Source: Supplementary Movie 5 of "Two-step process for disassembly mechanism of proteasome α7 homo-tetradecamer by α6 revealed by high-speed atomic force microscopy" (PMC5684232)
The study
The authors use HS-AFM to film single protein complexes in buffer. Human α7, made in E. coli, self-assembles into a homo-tetradecamer of two stacked seven-subunit rings (the double ring). Earlier work showed that adding another subunit, α6, takes this double ring apart; the authors ask how.

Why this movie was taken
It examines the stacking of the two rings in wild-type α7, apparently without α6. The substrate is bare mica, chosen because it holds the double ring less strongly than the chemically treated mica used elsewhere in the paper. The double ring is seen from the side, with its sidewall on the mica and the two rings next to each other. There is no fluorescent label: the image is surface topography, and brighter should mean higher. Single panel. Acquired at 3.3 frames per second (about 0.3 s per frame), played at 2x; no clock is visible in the frames supplied. Scale bar 10 nm (on the opening title frame). The file repeats many frames.

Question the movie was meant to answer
How do the two stacked α7 rings behave relative to each other over time?

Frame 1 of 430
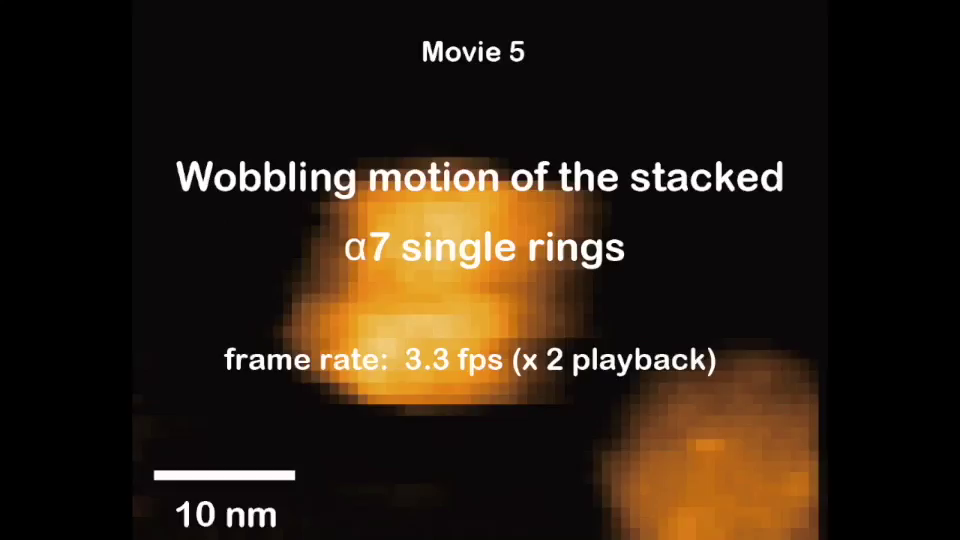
Human α7 is one of the seven different subunits that normally share each outer ring of the 20S proteasome, where the α rings cap the proteolytic β rings and gate substrate entry. Made alone, α7 assembles with itself into seven-membered rings, and two of these stack into a tetradecamer held together by noncovalent contacts. With no α6 apparently added, the movie asks how firm that stack is by itself: whether the rings stay locked face to face or tilt and slide against each other under thermal motion. Bare mica should hold the sidewall loosely enough for such motion to show.

At the start the double ring is intact and lying on its side. The two rings appear as parallel raised bands, each about 20 nm long including broadening by the tip, separated by a shallow groove that marks their interface. They are still in close contact, but not in perfect register: one ring sits slightly shifted along the interface, and their highest points differ. That could be an early sign of looseness, but uneven contact with the mica or drift during the line scan could also produce it, and one frame cannot show motion. The lower neighbouring particle, cut off by the field edge, is probably another α7 assembly in a different orientation.

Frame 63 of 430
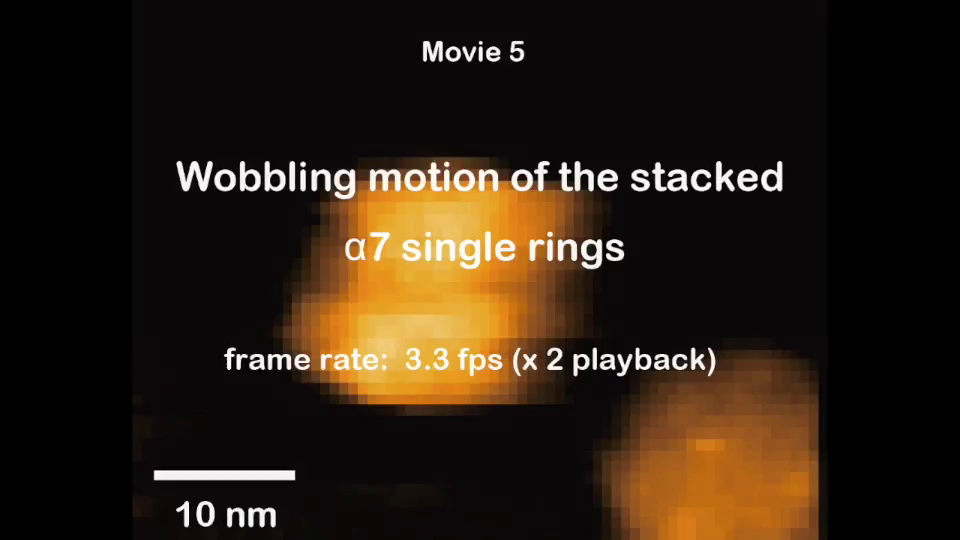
The α7 double ring shows no change here. Both rings, the groove between them and the neighbouring assembly keep exactly the same height pattern, down to individual pixels. A particle held loosely on bare mica and scanned afresh every 0.3 s would show at least small height fluctuations, so this is almost certainly one scan held on screen behind the opening title, not a period of real stillness.

The interval therefore tells us nothing about how firmly the two rings are bound. The slight offset between them remains a single observation, and it cannot yet be called a stable slipped arrangement, a moment in a larger motion or a scan distortion. Later scans can separate these: looseness at the interface should change the offset or angle of one ring relative to the other, whereas a particle rocking as a rigid body on the mica would carry both rings together.

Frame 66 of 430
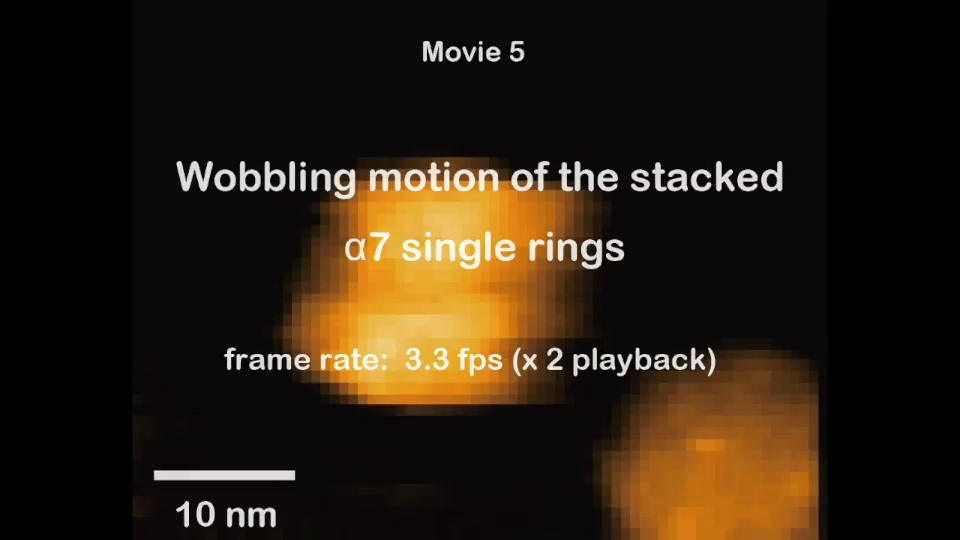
The α7 double ring has not changed: both rings, the groove at their interface and the neighbouring assembly keep the same height pattern as before, and only the title lettering has begun to fade. This is still the same held scan, so the interval adds no new measurement of the particle and says nothing yet about whether the rings move against each other.

The title names the behaviour as wobbling of the stacked single rings, but that is the authors' description and nothing seen so far tests it. The slight offset between the rings therefore remains one snapshot, the reference against which later scans can be compared once the tip's fresh passes are shown.

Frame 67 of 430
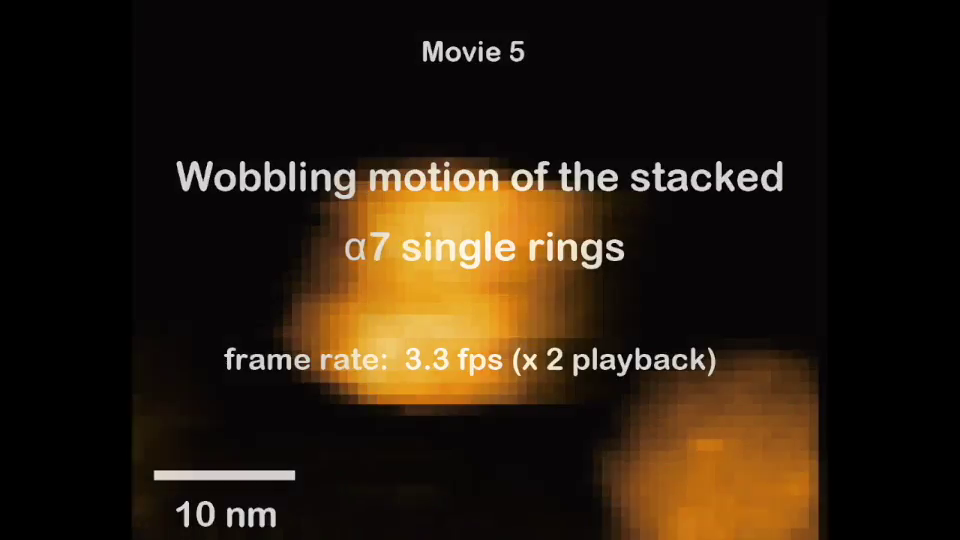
The α7 double ring is still intact, and no movement of one ring against the other can be established over this step. The two rings, the groove at their interface and the particle's outline all stay in place. The apparent height does shift faintly, with the outer flanks of both rings a little lower, but the neighbouring assembly also dims slightly and fine duplicate pixel edges appear within the particles. That pattern suggests the held scan is being blended into another one as the title fades, so these intermediate heights probably do not represent a real conformation.

If a later scan is indeed mixed in, the particle may have changed between the two, but the blend cannot separate ring-on-ring motion from rocking of the whole double ring or drift. The offset seen at the start therefore remains the reference, and the first unblended scan will be the first real test of the interface.

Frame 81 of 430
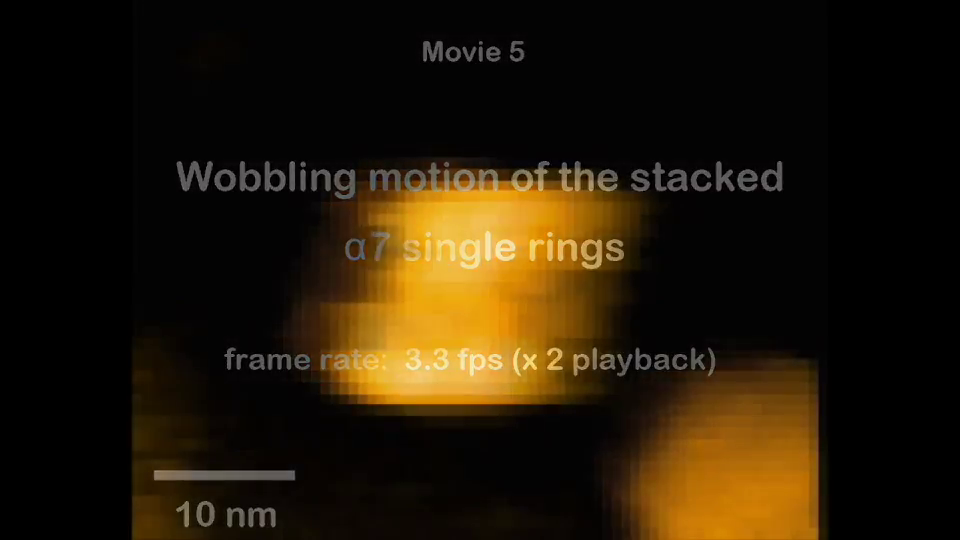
The α7 double ring stays associated while much of its apparent shift is shared with its surroundings. The fading ghost of the title scan confirms that other scans are being mixed in, and three fresh scans replace one another during the interval. In the newer signal both rings lie about 2–3 nm further toward the neighbouring assembly's side, but the neighbour is displaced by about 2 nm the same way. Most of this common step is therefore probably field drift rather than sliding on the mica.

What remains is a relative change. In the last of the three scans the lower ring's flank steps back by nearly 2 nm, about 1 nm of which the neighbour shares, while the upper ring stays forward. The pair looks more sheared, with its flanks now some 3–4 nm out of line, and the upper ring's extra displacement hints at play in the noncovalent interface. Ragged, line-by-line edges also suggest movement during the scan, which could itself produce apparent shear. With the old scan still overlaid, this is suggestive rather than proof of wobbling; a return of the offset in clean scans would be stronger evidence.

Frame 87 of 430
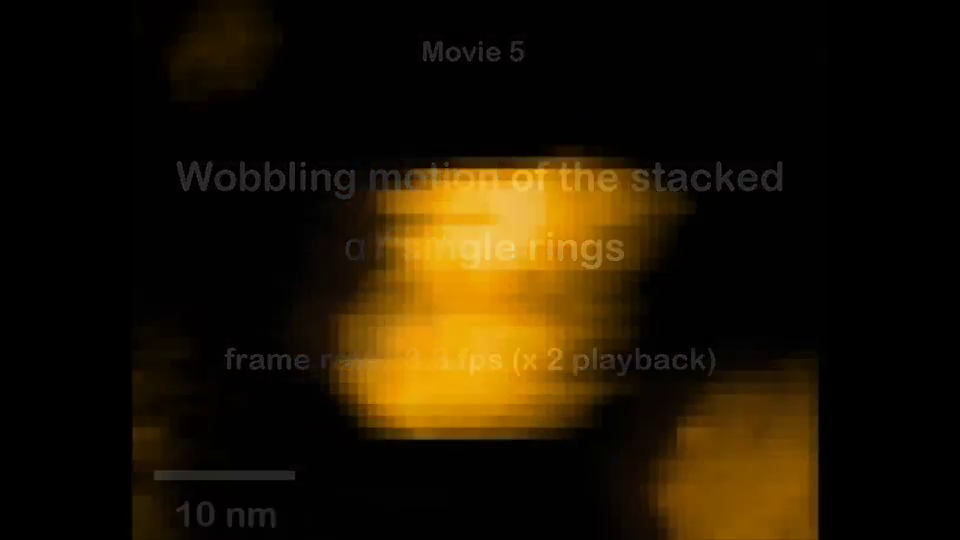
The two α7 rings remain joined, but their interface changes in two fresh scans about 0.3 s apart. In the first, both rings' flanks stay within about 1 nm of their previous places while the groove between them sharpens and a notch opens at one end. In the second, the upper ring's outer corner leans about 1 nm further to the same side, and the lower ring's far edge reaches about 2 nm further from it. The pair is now longer along its stacking axis, and both rings look lower.

This is what tilting or sliding at a compliant noncovalent interface would produce, probably driven by thermal motion and the scanning tip. Drift is a poor explanation for the lengthening, since the neighbouring assembly's edge moves by well under 1 nm and the two rings' outer ends move apart. The neighbour does lose about a third of its apparent height in the same scan, so the rings' height loss cannot be read as tilt alone. Line-to-line jumps still blur true shape, and no return swing is seen, so reversible wobbling is unproven. A low particle, of unknown identity, also becomes clear nearby.

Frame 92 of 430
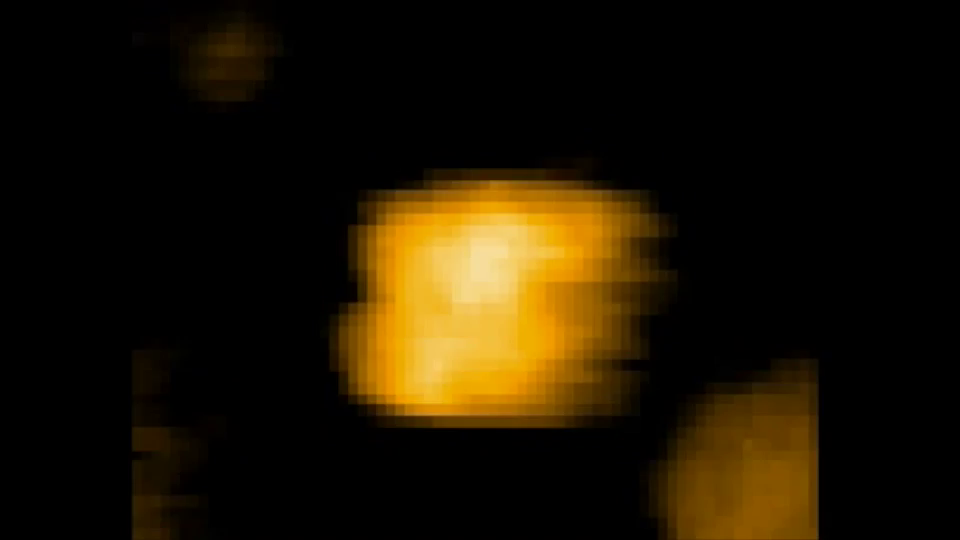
The two α7 rings swing partly back toward each other while staying joined, the first sign of a return movement. In the first scan free of title overlay, about 0.3 s after the last, the upper ring comes back by roughly 1–1.5 nm while the lower ring's flank on the side opposite the lean stays put, so the shear between them decreases. The pair shortens by about 2 nm along its stacking axis, and the groove at the interface gives way to a continuous high ridge running from one ring into the other.

The neighbouring assembly barely moves, so drift of the whole field is unlikely to explain this. The rings have probably tilted or slid back together across contacts that give without breaking. Rolling of the whole particle on the mica could also raise the ridge and hide the groove, and the ragged flank suggests motion during the scan. One partial reversal supports wobbling, but repeated swings are needed.

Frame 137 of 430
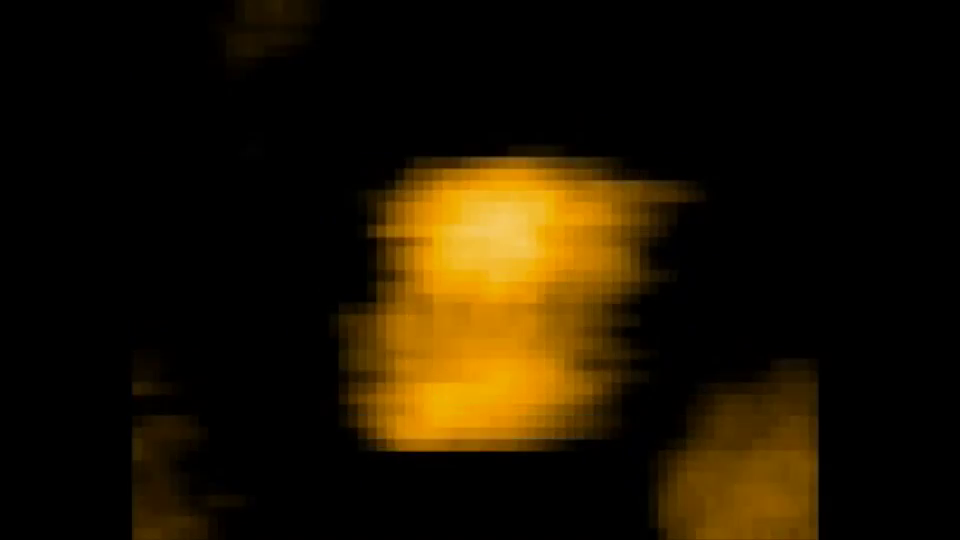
The α7 double ring stays compact for about 2.1 s, then its interface gives way over the next three scans, about 0.9 s, without coming apart. During the compact phase a nearly continuous high ridge joins the rings and their offset varies only slightly. The groove then reappears within one scan as the lower ring loses height and the upper ring's flank turns ragged, probably because that ring moved during the scan. In the next scan the groove partly refills and the particle shortens by about 1 nm, a failed re-docking. In the third the lower ring's far edge moves out by about 2 nm and the upper ring's by about 1 nm, leaving the two peaks nearly 12 nm apart, against 5–7 nm while compact.

This opening after the earlier closure strengthens the case for reversible wobbling. Thermal motion and tip force probably tilt the rings apart, hinge-like, while some noncovalent contacts hold. Rolling on the mica could also expose the groove. In the first open scan both the lower ring and the larger neighbour shift sideways by about 1 nm, so part of the shear there is scan drift. The final lengthening is not, because the rings' two ends move in opposite directions.

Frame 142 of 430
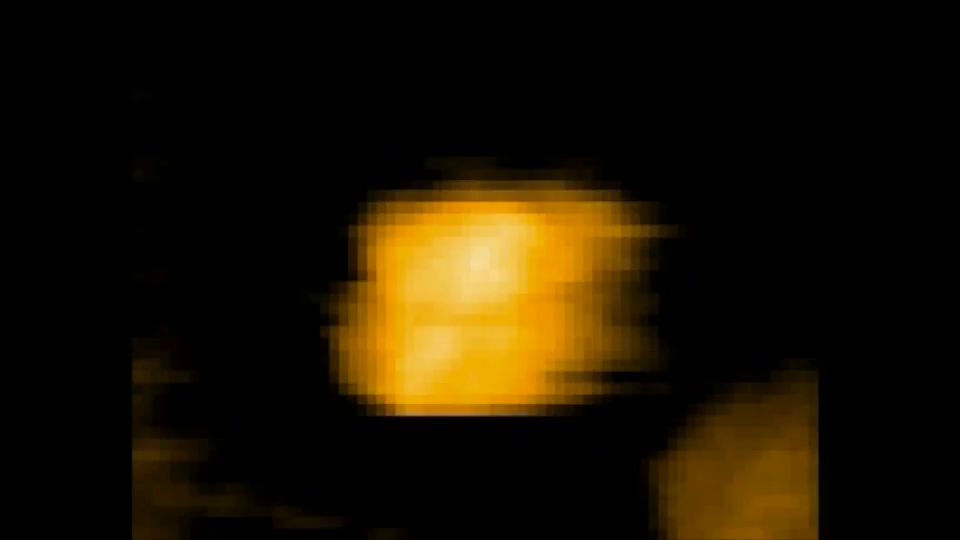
The α7 double ring closes again within a single scan, about 0.3 s, so the opened state was short-lived and the rings stayed joined. The outer edges of both rings move inward by roughly 2 nm each, and their peaks draw together from about 12 to 6–7 nm. The lower ring regains height and the groove between them nearly fills in. The sideways offset of the rings barely changes, so this swing looks more like a hinge closing than a slide back into register.

Because the rings approach from both sides while the neighbouring assembly hardly moves, drift cannot explain it. The remaining noncovalent contacts probably hold the rings close enough to re-dock once thermal motion or tip force relaxes. A second opening and closing makes reversible wobbling more convincing. Still, rolling on the mica could raise the lower ring, and movement along the slow scan direction could stretch one image and compress the next, exaggerating the amplitude.

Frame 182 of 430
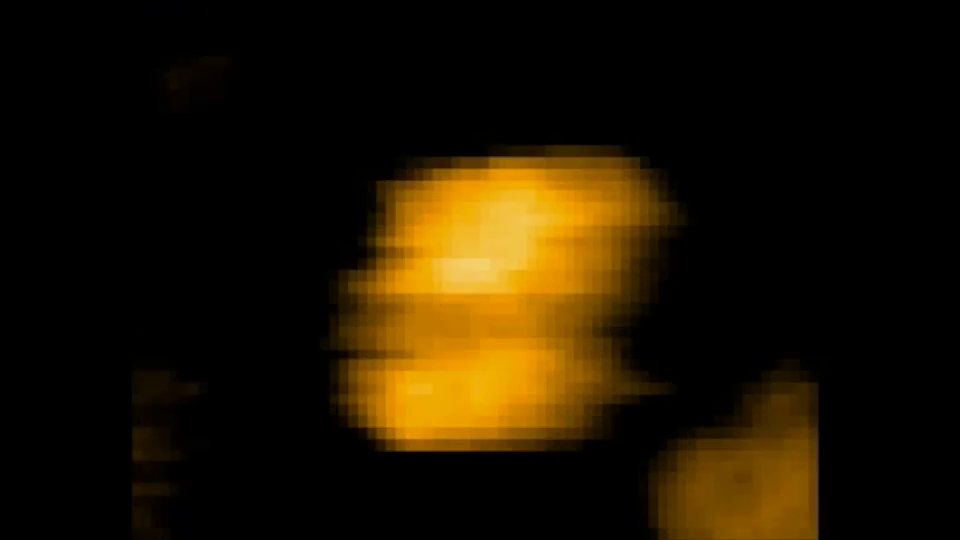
The α7 double ring stays docked for about 2.1 s, then its interface opens in two steps over two scans, with the rings still joined. While docked, the pair keeps a continuous high ridge and varies only slightly; one brief increase in lean is no larger than the neighbouring assembly's shift. Just before opening, a few scan lines jump at the upper ring's outer corner, perhaps the first sign of the particle loosening. In the first open scan the ridge drops to a deep groove, the upper ring turns ragged and the particle lengthens by about 1 nm.

In the second the groove broadens and the particle lengthens by a further 2 nm, mostly as the lower ring's far edge moves out, while the neighbour hardly moves. Long docking and abrupt loss of the ridge suggest a metastable interface whose noncovalent contacts partly give way under thermal motion or tip force. Both rings' peaks are lower than when docked, which would fit the rings leaning outward from each other, though rolling remains possible. The groove begins at a single scan line, so a ring probably jumped during the scan; its width may therefore overstate the true gap.

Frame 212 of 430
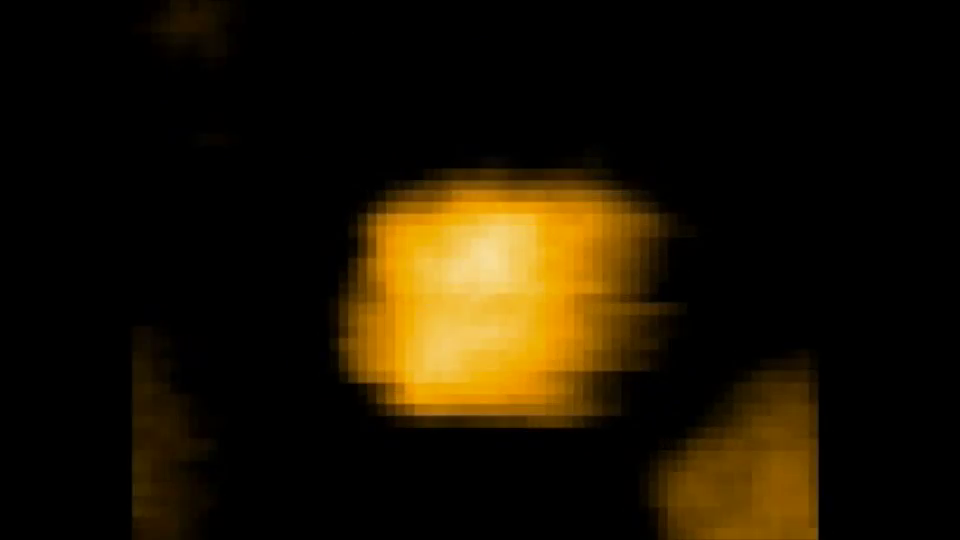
The two α7 rings pass through partly open arrangements for about 1.5 s, then re-dock without separating. The groove partly fills over the first two scans, as the lower ring regains height, deepens again over the next two, then gives way to a continuous high ridge. Between the widest reopening and the current scan, the peaks draw together from about 12 to 5 nm and the particle shortens by roughly 2 nm. The upper ring also swings back sideways, cutting the offset of the flanks from about 3 to 1 nm.

The larger neighbour shifts by only about 1 nm, so field drift cannot explain this. Unlike the second closure, this one combines approach with lateral realignment, so the interface probably allows both tilting and sliding. The intermediate grooves weaken a simple docked-or-open picture. Isolated gaps in the lower ring's outer edge suggest jumps faster than one scan, so some intermediates may be mixtures of positions; rolling or tip pushing could still contribute.

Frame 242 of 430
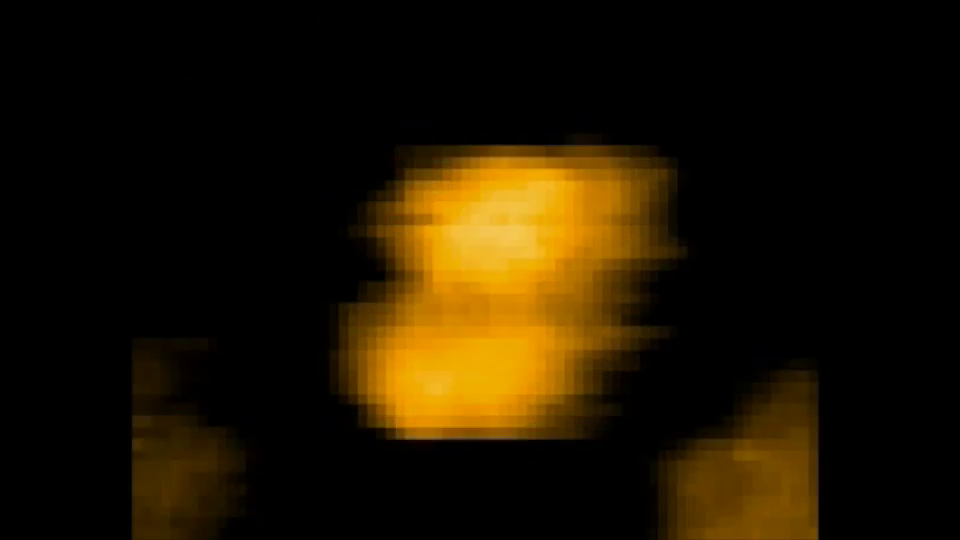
The α7 double ring stays docked for about 0.6 s, then its interface gives way twice in the next 1.2 s, with the rings still joined. A deep groove replaces the ridge within one scan, persists through the next, only partly fills in, then reopens wider. From the start of the interval to now, the peaks separate from about 5 to 10–11 nm and the particle lengthens by nearly 4 nm, the upper ring's outer edge moving out by about 2 nm and the lower ring's by about 1.5 nm.

The lower ring's sideways step at the first opening matches the neighbour's shift, so it is probably drift. By the last scan, though, the neighbour lies near its starting position, so the separation is probably real motion between the rings. Both peaks are lower again, as in the third opening, which suggests a recurring posture: either ring tilt or partial rolling on the mica. The failure to regain a full ridge between the two openings suggests that docking holds only weakly here. Abrupt bands at the outer edges again indicate jumps during scanning, so the exact gap is uncertain and tip force may contribute.

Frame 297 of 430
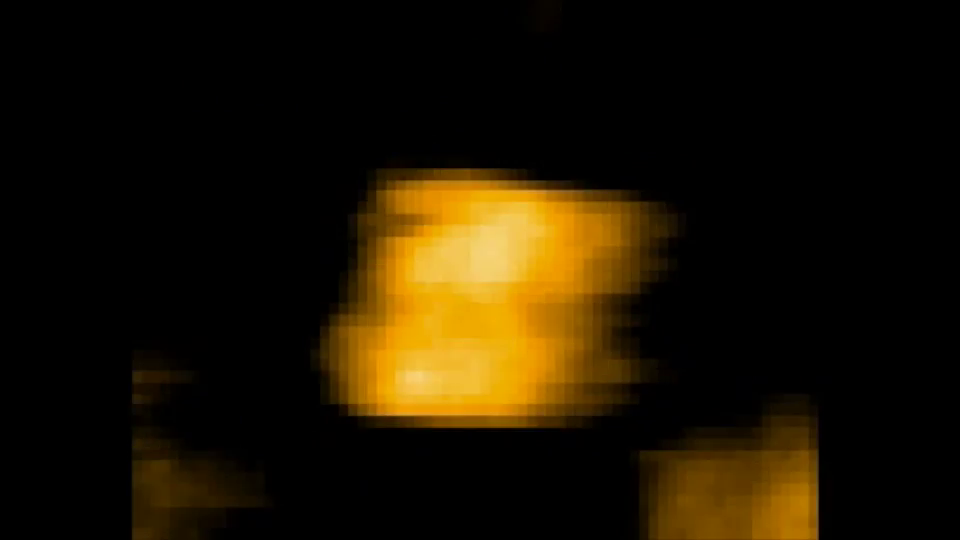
The α7 interface swings between narrow and wide openings every two or three scans for about 3.3 s, without the rings parting and without regaining a full ridge. The particle first shortens by nearly 3 nm over two scans. It then opens, partly fills, opens wider with peaks about 11 nm apart, partly fills and opens again, lengthening and shortening by 2–3 nm each time. After two shorter, still grooved scans it gapes most widely in the second-last scan, when the peaks stand about 13 nm apart and the lower ring is at its lowest.

At this widest point the neighbour is also displaced sideways by at least 2 nm, so part of the lower ring's step may be scan distortion; the upper ring's edge moves about 1 nm the opposite way, as real separation would. Within the next scan the particle shortens by about 5 nm and the lower ring regains height, but the peaks stay about 9 nm apart. Material bridges the interface on one flank while a notch remains on the other. That lopsided contact fits rings tilted about a hinge, probably held by a subset of noncovalent contacts. Such quick alternation is close to the scan rate, so the rings may swing faster than these scans can follow. Line jumps and rolling still limit the geometry.

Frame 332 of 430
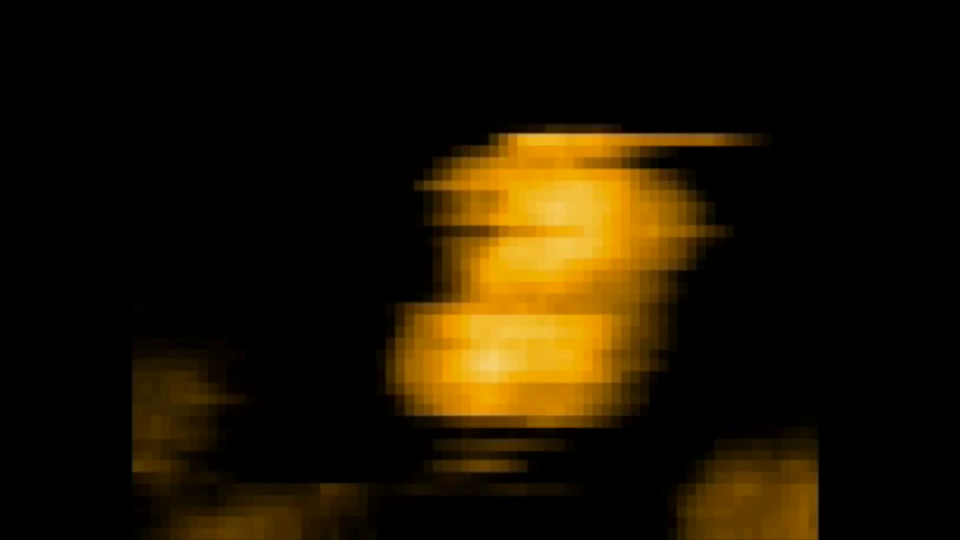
The α7 interface opens and closes almost scan by scan over about 2.1 s, and then the whole field around the double ring is jolted with its rings still joined. The bridge between the rings first broadens, then a groove cuts across it, partly refills, and gives way to a continuous docked ridge, the only full one in the interval. It reopens within about 0.3 s and partly refills once more. In both openings the particle lengthens by no more than about 1 nm, so much of the groove probably comes from ring tilt or rolling rather than end-to-end separation.

In the last scan the upper ring steps sideways by about 4–5 nm and the lower ring by about 3 nm, and the larger neighbour moves about 2 nm the same way. Because the step fades steadily from one end of the scanned field to the other, scan jolt or drift probably explains much of it, and sliding on weakly adhesive mica need not be invoked for more than a part. A step of about 1 nm at the interface could be real shear. Streaks beyond both outer edges make the greater apparent length unreliable. The peaks stay about 11 nm apart, so the remaining noncovalent contacts appear to hold the rings together through the jolt, which the tip may have caused.

